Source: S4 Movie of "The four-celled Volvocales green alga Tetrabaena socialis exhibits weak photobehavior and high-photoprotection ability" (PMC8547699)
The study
The authors examine how T. socialis, a volvocine alga whose colonies consist of four cells arranged in a square, each with two cilia and one eyespot, responds to light, and compare it with the unicellular relative Chlamydomonas reinhardtii.

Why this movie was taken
It belongs to the photoshock assay, which tests whether a swimmer stops or reverses on a sudden change in light intensity. One live colony of strain NIES-571 is filmed. Suspensions were washed, kept under dim red light for 15 min, then viewed by dark-field microscopy with dim red light (wavelength above 630 nm). No fluorescent marker is described; brightness is scattered light. Single greyscale panel. A white flash from a photographic flash unit is given at counter 50; the counter is at lower left and reads 1 in the first frame and 136 in the last. Recorded at 400 frames per second, replayed at 1/20 speed; the counter's unit is not stated. No scale bar.

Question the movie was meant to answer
How does the colony swim before and after the flash?

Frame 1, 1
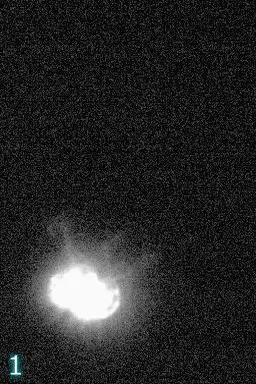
A *Tetrabaena* colony is four *Chlamydomonas*-like cells held in a square by extracellular matrix, and its eight cilia must work together to move it. In *Chlamydomonas*, the two cilia pull the cell forward with an asymmetric, breaststroke-like beat. Channelrhodopsins at the eyespot detect light, and a sudden bright flash depolarizes the cell enough to open voltage-gated calcium channels in the cilia. The calcium surge switches the axonemes to a symmetric, undulating waveform that pushes the cell backward for a fraction of a second: the photoshock response. The flash at counter 50 tests whether this colony also stops or reverses. Dim red light allows filming beforehand because it excites these photoreceptors only weakly.

At counter 1 the colony is in its unstimulated state. The cell bodies scatter so much light that they merge into one lobed, saturated mass, so neither the four cells nor their eyespots can be told apart. Faint streaks fan out from one side of the mass and are most likely cilia, which marks that side as the colony's anterior face. They are too dim to count or to reveal a waveform. One frame cannot show movement; if the colony is swimming forward, it should advance with this ciliated side leading.

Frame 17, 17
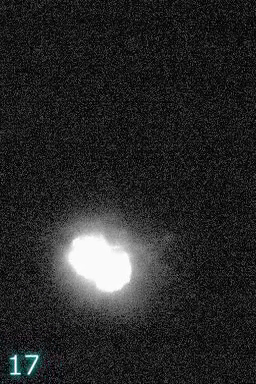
The colony is swimming forward before the flash: its cell mass advances by roughly half its own width with the ciliated side leading, which confirms that side as anterior. Progress is uneven. The colony barely moves from counter 1 to 4, then advances clearly between about 6 and 14 and less towards 17. This fits a cycle of effective and recovery strokes, in which each effective stroke drives a colony that has little inertia to coast on. Two cilia, one on each flank, extend forward and outward as nearly straight rods at counter 4. By 6 to 9, the clearest ciliary segment lies lower along one flank and looks bent, probably during a rearward sweep. The other cilia are lost in the cells' glare or out of focus. Synchrony among the eight cannot be established, nor can it be told whether each cell parts its own pair in a breaststroke, as *Chlamydomonas* does.

The colony also changes orientation: its long axis tilts, and a notch between lobes opens on the anterior side by 17. The rigidly joined cells are probably rolling or turning together, perhaps from unequal ciliary thrust, although tilt relative to the focal plane could contribute.

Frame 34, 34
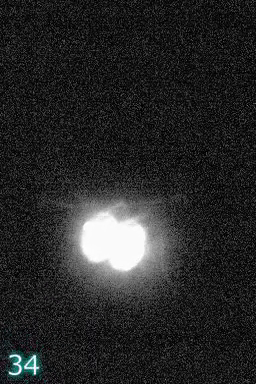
The colony completes a recovery phase and begins a new power stroke, still swimming forward before the flash. From counter 17 to 25 the cell mass advances little while blurred cilia reappear ahead of the anterior face. By 28 two nearly parallel cilia reach forward as straight rods, and by 34 the visible segments lie almost across the anterior face. Advance is fastest from 28 to 34, as expected when extended cilia sweep water rearward.

This repeats the earlier slow-then-fast pattern, with cilia extended forward near 4 and again near 25–28. The parallel pair leans and drops toward the same flank, whereas a *Chlamydomonas* breaststroke would part them. If they belong to one cell, this fits other colonial volvocines: cells of *Volvox* and peripheral cells of *Gonium* beat both cilia in nearly the same direction, and *T. socialis* shares their rotationally asymmetric microtubular rootlets and separated basal bodies [PMC3859500]. They could instead come from neighbouring cells.

The beat is not perfectly uniform: a cilium on the other flank already points sideways at 25 and slants rearward by 31, while the forward pair lags. Such phase differences could help turn the colony, whose long axis levels as the lobes shift together. Nothing indicates stopping or reversal, so this is the baseline stroke for comparison after counter 50.

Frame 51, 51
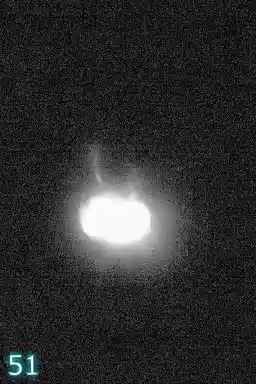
The flash reaches the colony at counter 50, lighting the whole field to saturation for that one frame, as the colony ends a recovery phase with cilia extended forward. Its cell mass advances briskly from counter 34 to about 38 and nearly halts by 42–43 as blurred cilia return ahead of the anterior face. A smaller push, about a tenth of its width, follows from 43 to 48, probably from cilia hidden in the glare, before the colony halts again. By 47–48 two long, gently curved cilia reach forward together. Extension near 4, 25–28 and 48 gives a fairly regular cycle of roughly 20–24 counts, or 50–60 ms at one frame per count, so the beat was still running just before the stimulus. The rearward notch between lobes disappears by about 43, and the long axis starts to level at 47–48, before the flash, suggesting that the rigidly joined cells continue to roll or turn.

At 51, 2.5 ms after the flash, one cilium still points forward, with its far end leaning outward, while its partner is blurred. The cell mass has barely moved since 48, but it was already pausing before the flash. Channelrhodopsin currents may already be triggering ciliary calcium entry; neither a new waveform nor reversal is visible yet.

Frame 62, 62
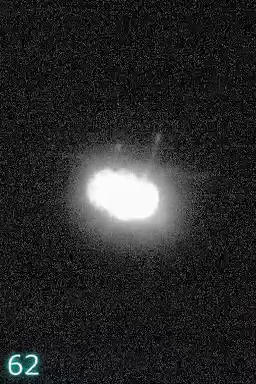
The colony resumes forward swimming straight after the flash, with no stop or reversal yet. One cilium near one flank swings outward, from pointing ahead at 51 to lying almost across the anterior face at 57 and slanting slightly rearward at 58. This looks like an ordinary effective stroke, so the outward lean at 51 was probably its beginning. The cell mass moves again from 51–52 and is close to full speed by 53, covering about a third of its width by 62.

A cilium near the opposite flank is out of phase: it becomes visible at 55 and reaches forward as a straight rod by 62. The flank with the sweeping cilium moves ahead of the other, tilting the long axis, as unequal thrust would predict, though rolling could contribute.

About 30 ms have passed since the flash. Photoreceptor currents may have occurred, but if so, they have not visibly switched these cilia to the symmetric waveform. A delayed response remains possible: in the study's *Chlamydomonas* recording, the cell was also still making forward strokes at this time.

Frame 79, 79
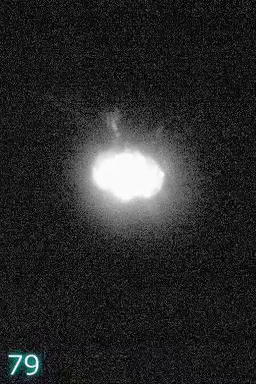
The colony still swims forward about 70 ms after the flash, by alternating thrust between its flanks. Its cell mass advances until about 68, pauses until about 76, then advances again, covering roughly a quarter of its width. The pause resembles those before the flash.

The cilium that was reaching forward at 62 leans outward by 68, bends by 71–73 and slants rearward beside its flank at 76, like an effective stroke. Its flank catches up and the long axis levels, which supports unequal thrust turning the colony. A cilium from the opposite flank lags: it extends during recovery by 68, stands upright at 76 and leans outward at 79, probably starting its next sweep.

In the study's *Chlamydomonas* recording, steady backward swimming sets in by about 40 ms after the same kind of flash, so a delayed response now looks less likely here. No undulating waveform is visible. The flash may not have excited the photoreceptors or raised ciliary calcium enough, or the axonemes may not have responded. The last seems least likely if the machinery is intact: another recording from the study shows a *T. socialis* colony halt spontaneously, with its cilia reported to turn symmetric.

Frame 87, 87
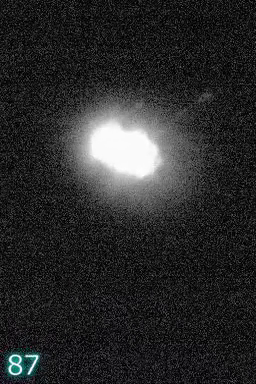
The colony makes another forward power stroke, with no photoshock reversal about 90 ms after the flash. Its cell mass advances about a third of its width, fastest from 80 to 84, then slows towards 87. The surge begins as the cilium that leaned outward at 79 drops: by 82–84 visible segments lie almost across the anterior face on that flank, as expected of a rearward sweep, although overlapping cilia could contribute.

That flank moves ahead, the long axis tilts and a notch opens between the anterior lobes by 86–87, again fitting unequal thrust on rigidly joined cells, with possible rolling. The opposite flank's cilium is out of phase: it stands nearly upright at 80–82 and leans well outward by 87, probably starting its next stroke.

The first flank repeats its sweep about 25 counts after the one near 57, and the opposite cilium leans outward again about 17 counts after doing so at 68. These intervals straddle the pre-flash rhythm, with no sign that the beat has stalled. The axonemes therefore seem to retain the asymmetric forward waveform, with no sign of a calcium-triggered switch.

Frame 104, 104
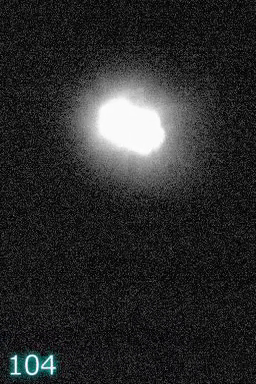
The colony is still swimming forward about 135 ms after the flash, and its flanks still take turns pulling. The cilium leaning outward at 87 drops almost sideways by 90–93 while its flank catches up and the long axis levels. Between 88 and 92 the colony's centre slips back by about 4% of its width, and it gains nothing until 95. The rear edge stays in place while the leading flank swings back, so this stroke mostly turns the rigidly joined cells, perhaps because cilia recovering on the other flank drag against it. The slip lasts only about 10 ms, so it is not a reversal.

From 95 to 104 the colony advances about a third of its width. A faint cilium on the opposite flank slants outward at 98 and lies nearly sideways by 101; that flank moves ahead and the tilt returns. Meanwhile another cilium reaches forward as a straight rod, clearest at 98, as in earlier strokes.

Strokes on each flank recur after roughly 18–20 counts, about 50 ms, no slower than before. *Chlamydomonas* in the study's matching recording was swimming backward by this time, so a delayed reversal looks still less likely. The movie cannot show whether calcium failed to enter or the axonemes ignored it.

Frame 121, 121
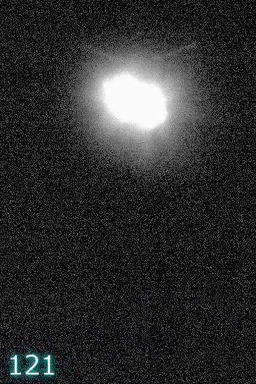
The colony completes another turning-then-pulling cycle and is still moving forward about 180 ms after the flash. Advance fades by 107 and almost stops until about 113. A faint cilium lies nearly sideways on the lagging flank at 107–110 as that flank catches up and the long axis levels, so this stroke, like the one near 90, mainly turns the rigidly joined cells. A short segment close to the anterior face at 107 may be a cilium folded in recovery.

Extended cilia reappear on both flanks by 113–115 and lean further outward by 121. This overlap of sweeps is greater than in the preceding strokes, and the colony surges about a fifth of its width from 115 to 121, probably because the flanks now pull together. The surge is no faster than the one near 82, and the tilt still returns, so thrust may remain unequal.

The pause brings a backward slip of only 1–2% of the colony's width, within the rocking. In the study's *Chlamydomonas* recording, backward swimming lasts about 450 ms, so a comparable reversal should be obvious here; the asymmetric forward stroke appears to persist.

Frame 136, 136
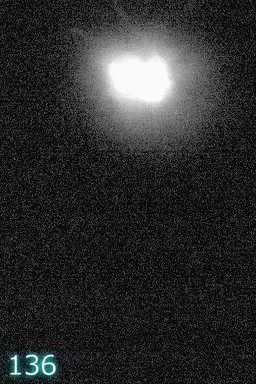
The colony ends the movie still swimming forward, about 215 ms after the flash. It gains about a third of its width in two pulls separated by a pause. From counter 121 to 126 the cilium on the lagging flank drops from leaning outward to nearly sideways. The colony surges and that flank catches up, levelling the long axis by 129–132. Advance almost stops from 127 to 130, then picks up slowly while faint cilia reappear ahead of the opposite flank. One leans further outward by 136 as the colony speeds up again and begins to tilt back, consistent with the next alternating stroke.

No pause since the flash has become a stop or reversal, and the visible sweeps retain the pre-flash pattern. This colony therefore shows no photoshock within the recording. In the study's matching *Chlamydomonas* recording, a flash at the same count drives the cell steadily backward well before this time. For this colony, weak photoreceptor excitation or too little calcium entry is the likelier explanation, because another colony in the study halts spontaneously with cilia reported to turn symmetric, so the axonemes can probably make the switch. Calcium measurements or reactivated axonemes would be needed to settle this.

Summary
A *Tetrabaena* colony is four rigidly joined *Chlamydomonas*-like cells whose eight cilia row it forward. The cilia reach ahead of the anterior face, then sweep outward and rearward. The colony has almost no inertia, so it surges during sweeps and nearly stops during recovery. Before the flash, cilia are extended near counters 4, 25–28 and 48. The flash saturates the single frame at 50, as the colony slows in one of these recoveries, and forward pulling resumes within one or two frames. The body surges about every 23 counts before the flash and every 19–20 after it, often with the flanks alternating, which rocks the long axis from side to side (clearest at 62–136). From 1 to 136 the colony advances about three of its own widths. It never stops lastingly, and its largest backward slip, at 88–92, is about 4% of its width. In *Chlamydomonas*, photoreceptor depolarization lets calcium into the cilia through channels including CAV2 and switches them to a symmetric, reversing waveform [PMC11621555]. No such switch is visible here. At one frame per count (2.5 ms), the record after the flash lasts about 215 ms.

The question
This colony swims forward before and after the flash. Frames 1–49 show the baseline, 51–62 the continued advance after the flash, and 79, 104 and 136 the later progress. Average speed is similar, about 8.5 widths per second before and 9 after, and the pauses near 69–75, 88–95, 107–113 and 126–130 resemble those before 50. The movie therefore clearly shows no stop or reversal within its length. The study's matching *Chlamydomonas* recording, with a flash at the same count, makes this meaningful: that cell makes forward strokes until about counter 64, then swims steadily backward until about 250, some 450 ms. The present record covers less than half of that span, but reversal should already be plain. It only partly establishes that the species lacks photoshock: this is one colony, and the light dose reaching it is unknown. Glare hides most cilia, so waveform is inferred from a few. In a separate recording, another colony halts spontaneously for about 3 s with its cilia reported to turn symmetric. The axonemes can therefore probably make the switch, and the weak link is more likely in photoreception or calcium entry.

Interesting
1. *Flanks stroke out of phase.* Different cells' cilia may be only loosely coordinated, with each cell keeping its own rhythm. Rocking is regular after about 62, with a 16–21 count cycle and up to about 30° per swing. Before the flash the tilt changes without a clear cycle. I am moderately sure of the alternation, but rolling could expose it, and nothing ties its onset to light. Test: film dimmer, face-on colonies with and without a flash and track all eight cilia.

2. *The beat is slow for a relative of* Chlamydomonas. The body surges at about 17–20 Hz here, against about 57 Hz for the cell in the matching *Chlamydomonas* recording and 44–61 Hz in other work [PMC10972011]. *Gonium* beats at about 10–15 Hz [PMC7616084], so a slower beat may have accompanied colony life. I am fairly sure of the rate. The flash did not lower it, although steady light lowers it in *Gonium* [PMC7616084]. Test: compare ATP-reactivated axonemes of the three species.

3. *Recovery brings little backward slip.* The *Chlamydomonas* cell gives back about 30% of its forward travel in slips between strokes. This colony gives back under 1% before the flash and about 3% after, much of it with rocking. Out-of-phase cilia may offset recovery drag, a possible benefit of colony life. Confidence is moderate for the difference and low for the cause. Test: track colonies and isolated cells, if obtainable, at equal magnification.

